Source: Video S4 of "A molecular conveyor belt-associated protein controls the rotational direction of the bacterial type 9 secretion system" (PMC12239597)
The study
F. johnsoniae glides on surfaces using the rotary T9SS, thought to drive a cell-surface conveyor belt that carries the adhesin SprB. The authors study how the belt-associated protein GldJ and the T9SS ring protein GldK work together, using mutants, cell tracking and simulations.

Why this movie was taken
To follow SprB as a readout of the conveyor belt. Three strains are shown, named by labels in the frames: wild type; GldJ ΔC8 (last eight amino acids of GldJ deleted); and GldJ ΔC8 also carrying the GldK point mutation N307S. They appear to be shown one after another, wild type first and N307S last. Cells were elongated with cephalexin. SprB is labelled with anti-SprB antibody and an Alexa Fluor 555 secondary antibody (bright spots), imaged by TIRF with a 100x objective and 20 ms exposures; cell bodies are faintly visible. Scale bar 5 µm. A clock in seconds is printed (0 s in the first frame, 20 s in the last); it may restart for each strain. The frame interval is not stated.

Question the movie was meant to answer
Does labelled SprB move along the cell surface in each strain, and if so how far, how fast and in what pattern?

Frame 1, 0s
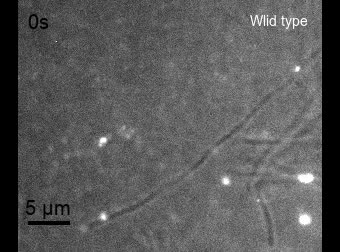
Flavobacterium johnsoniae has no flagella or pili for swimming or crawling; it glides by moving adhesins over its own surface. In the current model, the proton motive force drives the inner-membrane GldL/GldM motor, whose rotation is passed to the GldK/GldN ring beneath the outer membrane. That ring is thought to act as a pinion driving a belt that includes the lipoprotein GldJ. SprB, exported by the same T9SS, rides the belt. In wild type, other work shows it moving spirally over the cell surface, powered by the proton motive force (PMC9127263); when SprB grips the substrate, the cell moves instead. The experiment asks whether removing the GldJ tail changes this transport, and whether GldK N307S changes it again.

Cephalexin has blocked septation, so one wild-type cell here has become an undivided filament at least 30 µm long, a long runway for SprB. One labelled SprB cluster lies about 2 µm from its free pole. Another lies about 31 µm along, and cell body seems to continue past it out of view, so that end may not be a pole. A shorter cell carries a faint spot near its tip. Each spot is probably a cluster of antibody-linked SprB, and most SprB may be unlabelled. Several bright spots have no clear cell body beneath them, so they may be antibody aggregates or shed SprB. A single frame cannot show whether the belt is running.

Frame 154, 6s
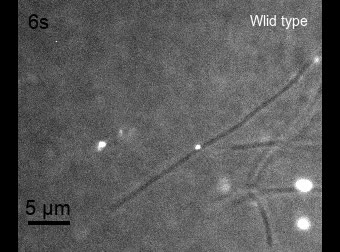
The wild-type belt is running: one SprB cluster travels from about 2 µm to nearly 13 µm from the filament's rear pole in 6 s, without stopping or reversing. It covers about 14 µm over the glass while the cell itself creeps forward 3-4 µm, so SprB moves relative to the surface at nearly 2 µm/s. Diffusion would not give such steady one-way motion; T9SS-driven transport would. The cluster also swings from one flank of the filament to the other and back about every 2 s, or every 4 µm of travel. It spreads out each time it crosses one way and is compact each time it crosses back, as expected if it winds around the far and near faces of the cell on a helical track.

Because this SprB moves forward over the glass, it is not anchored, and so is not what pushes the cell. In the current model, adhered SprB moving rearward relative to the cell gives thrust; unlabelled SprB probably does that here. The far cluster, about 31 µm from the rear pole, keeps pace with the cell instead, so not all labelled SprB is moving along the surface. The brightest spots off the filament hardly move, supporting their reading as aggregates or shed SprB.

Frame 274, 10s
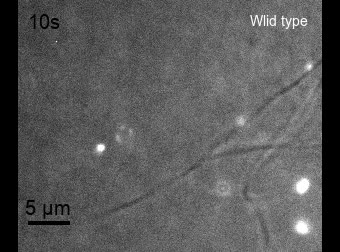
The belt keeps carrying the SprB cluster the same way while the cell itself reverses. The filament's free pole backs up by nearly 2 µm by 8 s and by about 3.5 µm by 9.6 s, though it fades and broadens after 8 s, probably lifting from the glass. Yet the cluster still goes about 6 µm over the glass toward the far end, which takes it from nearly 13 to about 21 µm from the pole. Along the cell surface that is still close to 2 µm/s. The cluster crosses the glass slowly while the cell slides against it, then faster after 9 s as the slide ends. SprB transport is therefore separable from the cell's direction: a changed balance among adhered SprB, rather than a reversed belt, could explain the reversal.

The cluster is compact near one flank at 6-7 s, broad as it crosses to the other by 8 s, stays on that flank to 10 s, then crosses back. This continues the helical path but more slowly, perhaps because the cell rolls as it slides.

The far cluster shifts back only 1-1.5 µm, in the same direction as the cell, so it stays on roughly the same stretch of surface. Any travel of its own is small beside that of the moving cluster.

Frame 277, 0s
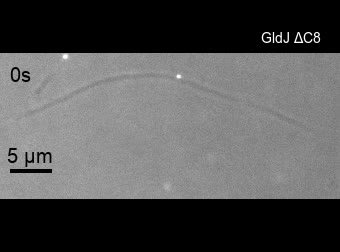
The movie now turns to GldJ ΔC8, a different cell with its clock restarted, so nothing here continues the wild-type run. Cephalexin has again produced an undivided filament, roughly 35 µm long, and one compact SprB cluster sits on it slightly past midway. If that spot is truly attached, this mutant still exports SprB to its surface. That would fit earlier work in which cells lacking the last eight GldJ residues kept a functional T9SS but showed very little motility (PMC9127263).

SprB export and SprB transport can therefore be considered separately. Losing the tail might weaken GldJ's coupling to the GldK ring, so SprB would stay put or wander. Or it might change how the motor drives the belt: in this study's companion films a tethered wild-type cell spins counterclockwise and a tethered GldJ ΔC8 cell clockwise, so its motor turns but in the opposite sense. This single frame cannot tell these apart. The tests are whether the cluster shifts relative to the filament's poles, against the wild-type benchmark of nearly 2 µm/s one way, and whether it winds around the cell. A second bright cluster lies where a short neighbouring cell fades from view, and probably sits on that cell.

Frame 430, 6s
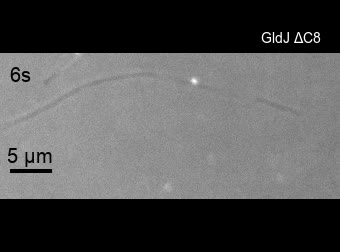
The GldJ ΔC8 belt still transports SprB, but slowly. The cluster starts about 16 µm from one pole and ends about 13 µm from it after 6 s, so it covers about 3 µm along the surface, or 0.5 µm/s, roughly a quarter of the wild-type rate. Transport is slight in the first second, runs at about 0.6 µm/s from 1 to 5 s, then slows to about 0.3 µm/s. The last eight residues of GldJ are therefore not essential for transport, though they may be needed for its normal speed.

The cluster and the cell take turns moving over the glass. In the first 2 s the cluster advances about 1.4 µm while the pole hardly shifts; afterwards the cluster moves only about 0.5 µm while the cell slides nearly 2 µm the opposite way. From then on it may be gripping the surface: SprB moving rearward on the cell is the direction expected to give thrust, but adhesion could also slow it. Weaker GldJ-GldK coupling is another possibility.

Throughout, the cluster keeps to one flank of the filament. The wild-type cluster wound about once around the cell over a similar distance, so this path looks straighter than a normal helix. The second cluster and the neighbouring cell's tip advance 1-1.5 µm together, so it rides on that cell.

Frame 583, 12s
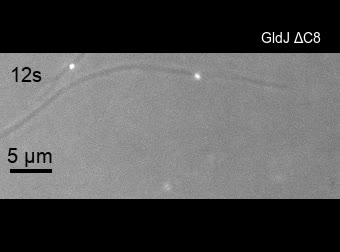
In this GldJ ΔC8 cell, SprB transport nearly stops and then resumes. Until about 8.5 s the cluster gains only 0.3 µm on the far pole and backs up over the glass, so it mostly rides with the cell. The pole then lifts out of focus, and when it lies flat again at 11 s the cluster is only about 11 µm from it, closing to 10.5 µm by 12 s. The shorter distance persists in focus, so this is probably real travel: about 2.5 µm over the interval, or 0.4 µm/s. The wild-type belt carried SprB more than 10 µm along the surface in a similar time. Weak GldJ-GldK coupling could explain the slow, uneven pace, as could opposing drives. The cluster's 0.9 µm back-and-forth on the glass does not show belt reversal, because its distance to the pole never grows clearly.

The cluster moves from one flank of the filament to the other between 10 and 11.3 s, its first crossing. The filament's far part swings about 3 µm sideways and lifts around the same time, so the cell may have rolled instead. That swing suggests loose attachment.

The neighbour shifts roughly 2.5-3 µm and meets the filament, its own cluster staying 5-6 µm from its tip, again carried with the cell.

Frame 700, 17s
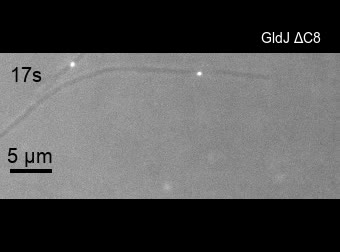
The GldJ ΔC8 belt speeds up for a short bout, shown by the cell sliding while its SprB cluster stays put. From 12 to about 15 s the filament backs up by roughly 2.3 µm with its pole in focus, so this is real sliding. The cluster barely shifts on the glass, so it moves rearward on the cell at about 0.8 µm/s, under half the wild-type speed. After 15 s the pole creeps back slightly and the cluster shifts about 0.3 µm the same way, staying about 8 µm from it, so transport pauses.

Rearward SprB held on the glass is the geometry expected to give thrust. It could instead be passively stuck while other adhesins pull the cell. Intermittent GldJ-GldK coupling could explain the uneven pattern. The cluster stays on its new flank throughout. In 17 s it has travelled about 8 µm along the cell and changed flank only once, a distance over which the wild-type cluster wound about twice around. Losing the GldJ tail may therefore alter the route of SprB as well as its speed. The neighbour's cluster hardly moves.

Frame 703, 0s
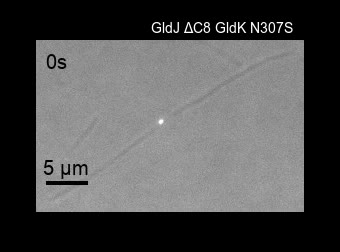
The movie now turns to GldJ ΔC8 carrying GldK N307S, in a different cell with a restarted clock, so no movement can be read across the change. Cephalexin has again left an undivided filament, about 34 µm long, with one compact SprB cluster near its middle, roughly 16 µm from one pole and 18 µm from the other. If the cluster is attached, this double mutant still exports SprB; a short neighbouring cell shows no labelled SprB.

The substitution swaps asparagine for the smaller serine in the proposed pinion ring. It may be a compensating change that lets GldK engage the shortened GldJ, but that is a guess. Restored coupling predicts a sustained one-way run approaching the wild-type rate of nearly 2 µm/s, winding around the cell; failure predicts the slow, uneven transport along one flank seen in GldJ ΔC8. N307S could also alter the motor's direction: companion films of this study label tethered N307S cells spinning either clockwise or counterclockwise. Both poles appear in view, so SprB transport can be separated from sliding of the cell. This frame alone cannot show whether the belt runs.

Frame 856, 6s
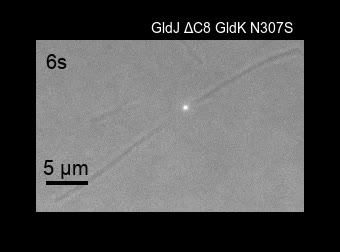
The double-mutant belt is carrying SprB one way, but slowly. The cluster advances about 3.4 µm over the glass in 6 s. The filament slides the same way by about 0.7 µm, mostly between 3 and 5 s, leaving nearly 3 µm of travel along the surface, or just under 0.5 µm/s. Surface travel slackens for about a second near 4 s but does not reverse.

This is no faster than the GldJ ΔC8 cluster over its first 6 s, and stays far below the wild-type's nearly 2 µm/s. What differs is the route. The cluster swings from one flank of the filament to the other by about 2.5 s and back by 5 s, spanning nearly 1 µm, then starts across again. It is compact on the outward crossing and spread out on the return, as expected if it passes the near and then the far face of the cell. A helical path is the simplest reading, where the GldJ ΔC8 cluster kept to one flank, though a rolling cell could contribute. N307S may therefore affect the route more than the speed here; one run cannot decide.

A short neighbour pivots, fades and reappears reoriented, so it is probably loosely tethered. Another reaches the filament, then backs away, perhaps by gliding.

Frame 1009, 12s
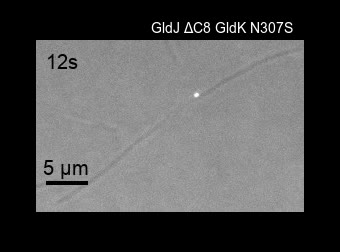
The double-mutant belt keeps carrying SprB the same way, at about 0.3 µm/s. The cluster gains roughly 2 µm over the glass from 6 to 12 s, while the rear pole advances only about 0.4 µm, nearly all of it after 11 s. About 1.7 µm of this is therefore transport along the cell surface, slowing briefly around 11 s. Because the cluster is then still crossing the cell, its quicker last step is partly sideways.

After 12 s the cluster has gained about 4.5 µm on its rear pole, at an average near one-fifth of wild-type speed. That is no more than the GldJ ΔC8 cluster managed in 12 s, so N307S has not visibly improved speed; drag from the antibody-linked cluster is another possible limit.

The cluster reaches one flank by 7.5 s, spreads and looks double around 9-10 s as it crosses, and is compact on the opposite flank by 12 s. It again spreads on the same crossing, so it appears to wind around the cell about once every 2 µm, against about 4 µm in wild type. In wild type the spread crossing ran the opposite way across the cell. If spreading marks the far face in both, the winding sense differs, but a difference in focus could mislead.

The short neighbour swings abruptly between 7 and 8 s, then fades, consistent with loose tethering.

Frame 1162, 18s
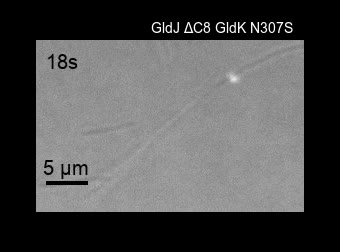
The double-mutant filament is now gliding, and its SprB cluster is carried mostly with it. The cluster advances nearly 5 µm over the glass in 6 s, fastest around 15-17 s at about 1 µm/s, but the rear pole also advances by roughly 3 µm along the cell axis. That leaves only 1.5-2 µm of travel along the surface, near 0.3 µm/s, so the faster spot does not show a faster belt. The estimate is rough because the rear part lifts from focus after 14 s and swings sideways, and the leading pole is out of view.

The cell's sliding implies thrust, probably from adhered, unlabelled SprB elsewhere, since this cluster moves forward over the glass. The cluster crosses the cell between 13 and 15 s as a compact spot, then stays on that flank while the cell glides. By 18 s it becomes diffuse and irregular, as it did at its earlier return crossings, so it may be starting around the far face; lifting with the cell is an alternative.

The short neighbour flips orientation around 14 s, then backs away by at least 1 µm, perhaps gliding or still loosely tethered.

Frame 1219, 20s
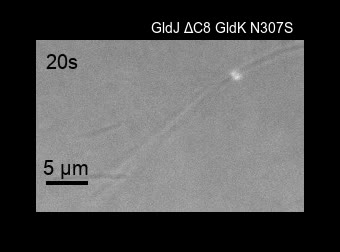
The double-mutant filament has almost stopped gliding, and its SprB cluster has slowed with it. The cluster advances only about 0.4 µm over the glass in 2 s, and the faint rear pole creeps forward by about as much, so no transport along the surface is clear in this interval. The drop from about 1 µm/s around 15-17 s supports reading that burst as cell movement rather than a faster belt. The cluster stays broad and irregular as it moves slowly back across the filament, as on its earlier return crossings; it may be passing the far face of the cell, or several SprB complexes may be travelling together.

Another cell near the filament's rear pole advances about 1.5 µm, probably gliding, while the short neighbour backs away by a little over 1 µm and then fades, probably lifting from the glass.

Over 20 s this cluster gained about 6 µm on its rear pole, without reversing. The GldJ ΔC8 cluster did not reverse along its cell either, and covered about 8 µm in 17 s. N307S therefore brought no visible gain in speed here. The double-mutant cluster did swing repeatedly from flank to flank, so N307S may restore winding around the cell; with one main cluster followed per strain, that remains tentative.

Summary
F. johnsoniae exports SprB through the T9SS. In the current model, a proton-driven motor turns the GldK-containing ring, which drives a GldJ-containing belt carrying SprB; adhered SprB then pushes the cell. Cephalexin-elongated cells make this track long. In wild type, one SprB cluster travelled one way at nearly 2 µm/s along the surface from 0 to 10 s, even while its cell reversed between 6 and about 9.6 s. It swung from flank to flank about once every 4 µm, as expected for a helical track. In GldJ ΔC8, SprB moved about 8 µm along the surface in 17 s. It ran at about 0.6 µm/s from 1 to 5 s, almost stopped until about 8.5 s, resumed, reached 0.8 µm/s between 12 and 15 s while its cell slid, then paused. It changed flank only once. With GldK N307S added, SprB moved about 6 µm in 20 s, starting near 0.5 µm/s and slowing to 0.3 µm/s or less, but again swung repeatedly from flank to flank. Its faster shift at 15-17 s was mostly cell gliding. N307S therefore did not visibly improve net transport here; it may have changed the route.

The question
Partly answered. Labelled SprB moved along the surface in all three strains, one way in each: about 20 µm in nearly 11 s in wild type, 8 µm in 17 s in GldJ ΔC8 and 6 µm in 20 s in the double mutant. The pattern differed too. Wild-type and double-mutant clusters alternated between flanks and were compact on one crossing and spread on the other, which supports paths around the cell. The GldJ ΔC8 cluster stayed on one flank for 10 s, and its only crossing coincided with swinging of the cell. With one main cluster per strain, and poles fading or leaving view, the movie cannot establish typical speeds, pausing or rescue by N307S. In a companion film, most tracked double-mutant cells ended within about 3 µm of their starting point over up to 25 s, so slow belt transport fits weak gliding.

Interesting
1. The wild-type cell reversed while its tracked SprB kept its direction. Net thrust may depend on which SprB adheres, not on the motor reversing. I am fairly confident of the observation, less of the cause. Simultaneous tracking of many SprB and their surface contacts would test it.

2. Facing its travel, the wild-type cluster was spread when crossing left to right and compact on the way back; in the double mutant it was the reverse, at every clear crossing. If spreading marks the face away from the glass, the two tracks wind in opposite senses. Companion films show a tethered wild-type cell spinning counterclockwise and a GldJ ΔC8 cell clockwise, with N307S cells labelled as doing either. Confidence is moderate in the observation and low in the link, since focus may differ between films. Three-dimensional SprB tracking in cells of known motor direction would test it.

3. GldJ ΔC8 SprB moved along the surface while it stayed nearly fixed on the glass and its cell slid. The bout could be active transport giving thrust, or passive sticking while other adhesins pulled. Confidence in the cause is low. Tracking SprB on immobilised cells, with and without a proton-motive-force inhibitor, would separate intrinsic pauses from surface drag.

